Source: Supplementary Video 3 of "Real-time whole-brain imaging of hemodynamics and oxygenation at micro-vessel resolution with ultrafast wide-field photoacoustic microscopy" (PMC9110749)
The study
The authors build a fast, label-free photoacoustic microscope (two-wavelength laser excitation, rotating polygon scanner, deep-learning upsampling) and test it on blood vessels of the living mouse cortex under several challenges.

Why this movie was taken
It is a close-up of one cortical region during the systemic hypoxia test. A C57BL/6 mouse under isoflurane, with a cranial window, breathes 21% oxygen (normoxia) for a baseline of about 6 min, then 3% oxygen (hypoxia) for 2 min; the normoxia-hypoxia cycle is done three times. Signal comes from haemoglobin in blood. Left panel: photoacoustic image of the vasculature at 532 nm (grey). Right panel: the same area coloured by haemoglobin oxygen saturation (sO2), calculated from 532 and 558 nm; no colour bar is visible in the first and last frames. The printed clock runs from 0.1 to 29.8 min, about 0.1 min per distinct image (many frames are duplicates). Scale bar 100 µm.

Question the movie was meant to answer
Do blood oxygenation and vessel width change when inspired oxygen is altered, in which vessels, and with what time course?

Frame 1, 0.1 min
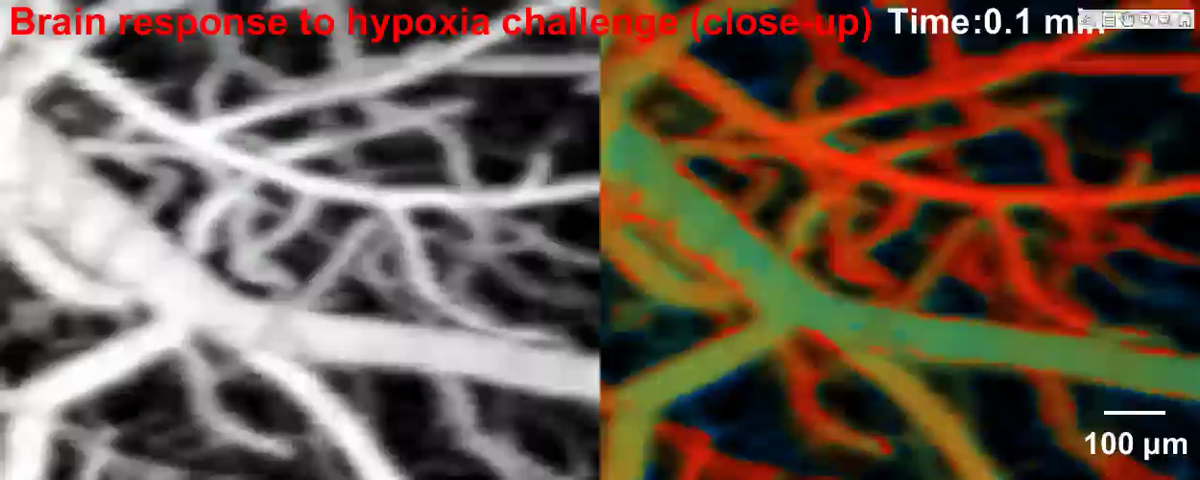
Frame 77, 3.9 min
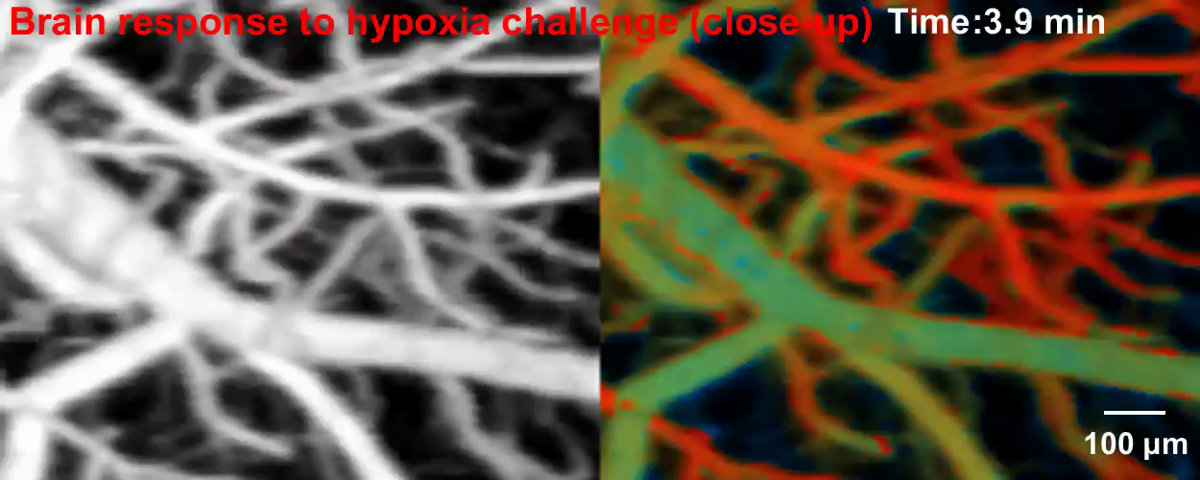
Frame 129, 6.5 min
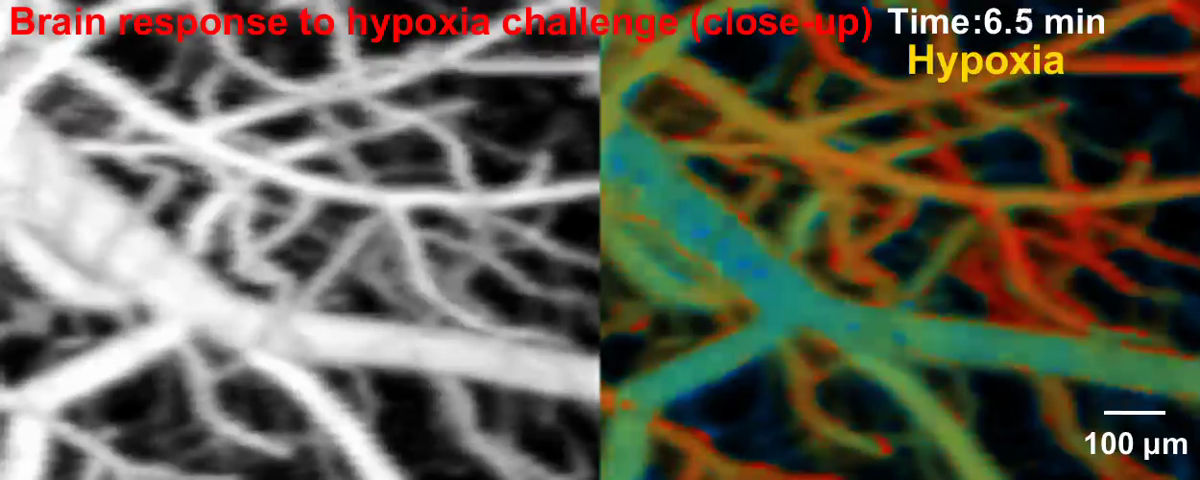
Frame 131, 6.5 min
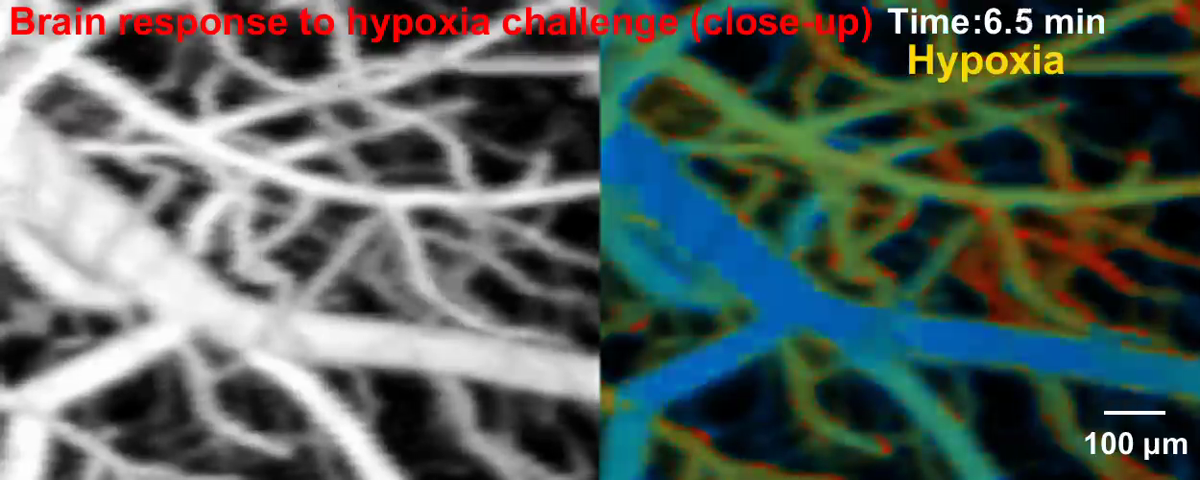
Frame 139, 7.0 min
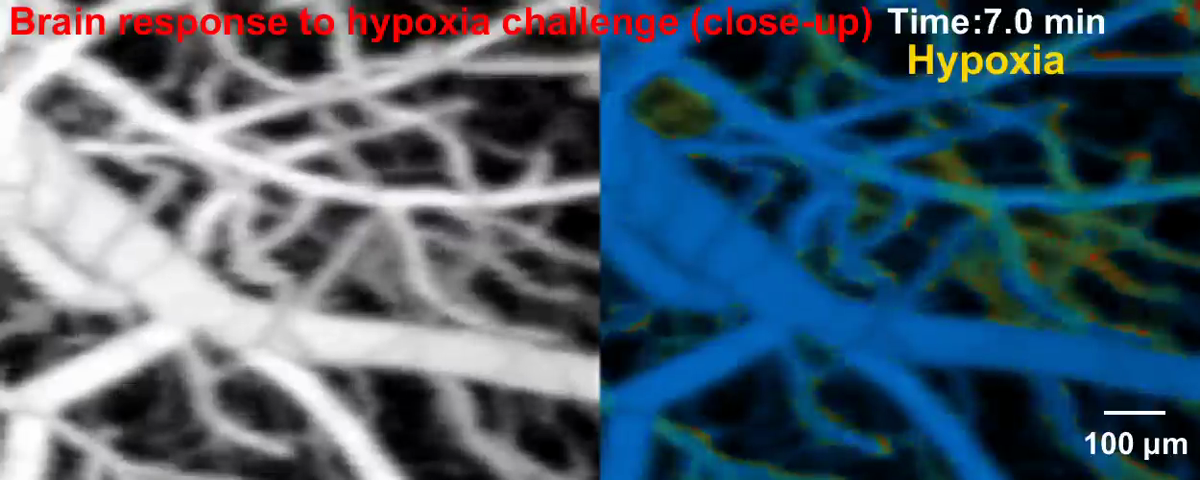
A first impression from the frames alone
Small venules step to lower saturation after the first hypoxia and stay there, while the trunk vein ends higher. Seen: before 6 min the slender venule often reads close to the artery, and the thin vessel beside the artery is also fairly high. After 8.3 min both read clearly lower and never return to their early level, even when the artery is near its best (9.9, 12.8, 24.4 min). The trunk vein ends above its early average. Inference: one brief hypoxia may have redistributed flow or extraction among small territories, for example by slower capillary flow or raised oxygen use locally. Opposite changes in small and large veins argue against a simple shared wavelength drift, but size-dependent bias, background change or a focus shift could still do it.

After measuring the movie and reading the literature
Small brain veins drift lower; trunk vein rises
In one mouse given three brief low-oxygen challenges, small brain vessels came to read less oxygenated, but much of that loss was visible before the first challenge and only one or two of five small vessels stayed low, while the large vein beside them read steadily more oxygenated.

The tests that would settle cause (a 30 min normoxic control, raw two-wavelength signals, red-cell speed, more animals) cannot be run here. What follows is what one animal's display colours show.

The first reader saw two small vessels lose saturation after the first hypoxia and stay low, while the trunk vein ended higher. I traced hue, a proxy for sO2, along 21 vessel segments.

The slender venule does end lower: 24 deg at the start, about 57 at the end, across the whole lumen and without displacement. All six later matched peaks exceed its last pre-hypoxia peak. Relative to artery and late baseline, three of five small vessels step lower after hypoxia 1. That part of the observation stands.

Two things narrow it. First, timing: small vessels and 9 of 10 arteries were already drifting lower in baseline, three of five small vessels show a placebo step inside baseline, and tiles shifted by 15 deg or more were as common just before hypoxia 1 (60/178) as after it (53/185). Part of that late-baseline fall is a reversible trough. Second, persistence: only one of five small vessels is clearly lower at the end after adjustment for the artery, one is borderline, and two reverse, including the thin vessel the reader named, which returns to its starting colour.

The trunk rise is seen at three of three sites and grows with each cycle relative to the artery, though the same sign appears within baseline. In the whole-cortex movie, change among veins is not ordered by calibre, although the thickest class rises most at the end; it varies with position, and arteries share that variation. Extremes also converge toward mid-scale, which compression of contrast could produce. SNP and stroke baselines do not show the early drift (2 of 572 tiles), so it belongs to this session: systemic physiology or a session-specific measurement drift.

The paper reports a 'gradual decrease in the baseline sO2' and plots it for N=4, in arteries and veins, starting before the first hypoxia. It attributes this to greater extraction, although the two curves fall in proportion. It does not mention the rising trunk or the vessel-specific excess. The nearest other paper I opened, on recurrent apnoea in rats, finds tissue oxygen rising over repeated desaturations, without vessel resolution.

So the small-vessel fall is mostly the reported drift. Lasting redistribution of extraction in one or two small territories is possible, at about 10%, and untested.

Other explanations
1. First hypoxia redistributes flow or extraction in small territories (about 15%). For: 3 of 5 artery-adjusted steps; slender peaks 6 of 6; in sm_lowleft a step beats a ramp (BIC 126.3 v 131.2). Against: placebo step in baseline 3 of 5; clear persistence in 1 of 5, borderline in 1; thin and curved vessels reverse after hypoxia 3; no monotonic calibre relation among veins in movie 2. No flow data.
2. Contrast compression or changing background, pulling readings toward mid-scale (about 18% as main cause). For: low-hue pixels rise and high-hue pixels fall, most after hypoxia 3; flanking tissue near the slender venule shifts too, 15 to 42-56 deg. Against: slender change is several times that of pixels of equal starting hue (about +30 v +6); after hypoxia 1 and 2 some mid-hue veins move away from mid-scale.
3. Focus or registration shift (about 4%). For: sharpness falls during the same baseline minutes. Against: shift at most 0.04 px; within-epoch hue-sharpness correlations are weak and change sign.
4. Real rise of saturation in large draining veins (hyperaemia or lower consumption), about 8% as the whole account. For: trunk 3 of 3 sites, large veins in movie 2. Against: same-sign change inside baseline; Fig. 3g venous mean of N=4 falls; no absolute calibration; the artery covariate may over-correct.

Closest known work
PMC9110749 (source, opened): nearest. Same recording; reports the gradual normoxic fall. What is left as new: opposite movement of trunk vein (3 of 3 sites) and vessel-specific excess in 1-2 of 5 small vessels, in one animal.
PMC2817656 (opened): rats with recurrent apnoea; cortical PtO2 climbs above baseline while SpO2 recovers. Same: normoxic set point shifts after repeated desaturation, in the direction of the trunk. Differs: tissue pO2, hypercapnia, no vessel resolution; controls stable over 60 min.
PMC6636997 (opened): two-photon pO2 in awake mouse cortex, capillary heterogeneity. Differs: resting, no hypoxia time course.
PMC6160581 (search abstract only): model of capillary outflow saturation heterogeneity.
PMC12747520 (search abstract only): photoacoustic CMRO2 surge after neonatal hypoxia-ischaemia; other insult and age.
PMC12173086 (search abstract only): human retina, regional saturation differences during hypoxia.

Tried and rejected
Focus/registration as sole cause. Display clipping. A calibre rule: vein change after hypoxia 1 from thinnest to thickest is -2.1, 2.9, 3.4, -2.6, -2.3; the thickest class does rise most after hypoxia 3 (-18.4 v -6 to -11), which partly favours the first reader. A common step time in small veins: best single steps 5.0, 21.5, 25.5, 9.5, 20.0 min in the five small vessels and 13.0 in a larger branch. Generic instrument drift: not seen in SNP or stroke baselines. My own earlier reading that most of the slender change precedes hypoxia was narrowed, because part of the late-baseline value is a reversible trough. Nine literature searches gave no report of small and trunk veins diverging after hypoxia; they match titles and abstracts only.

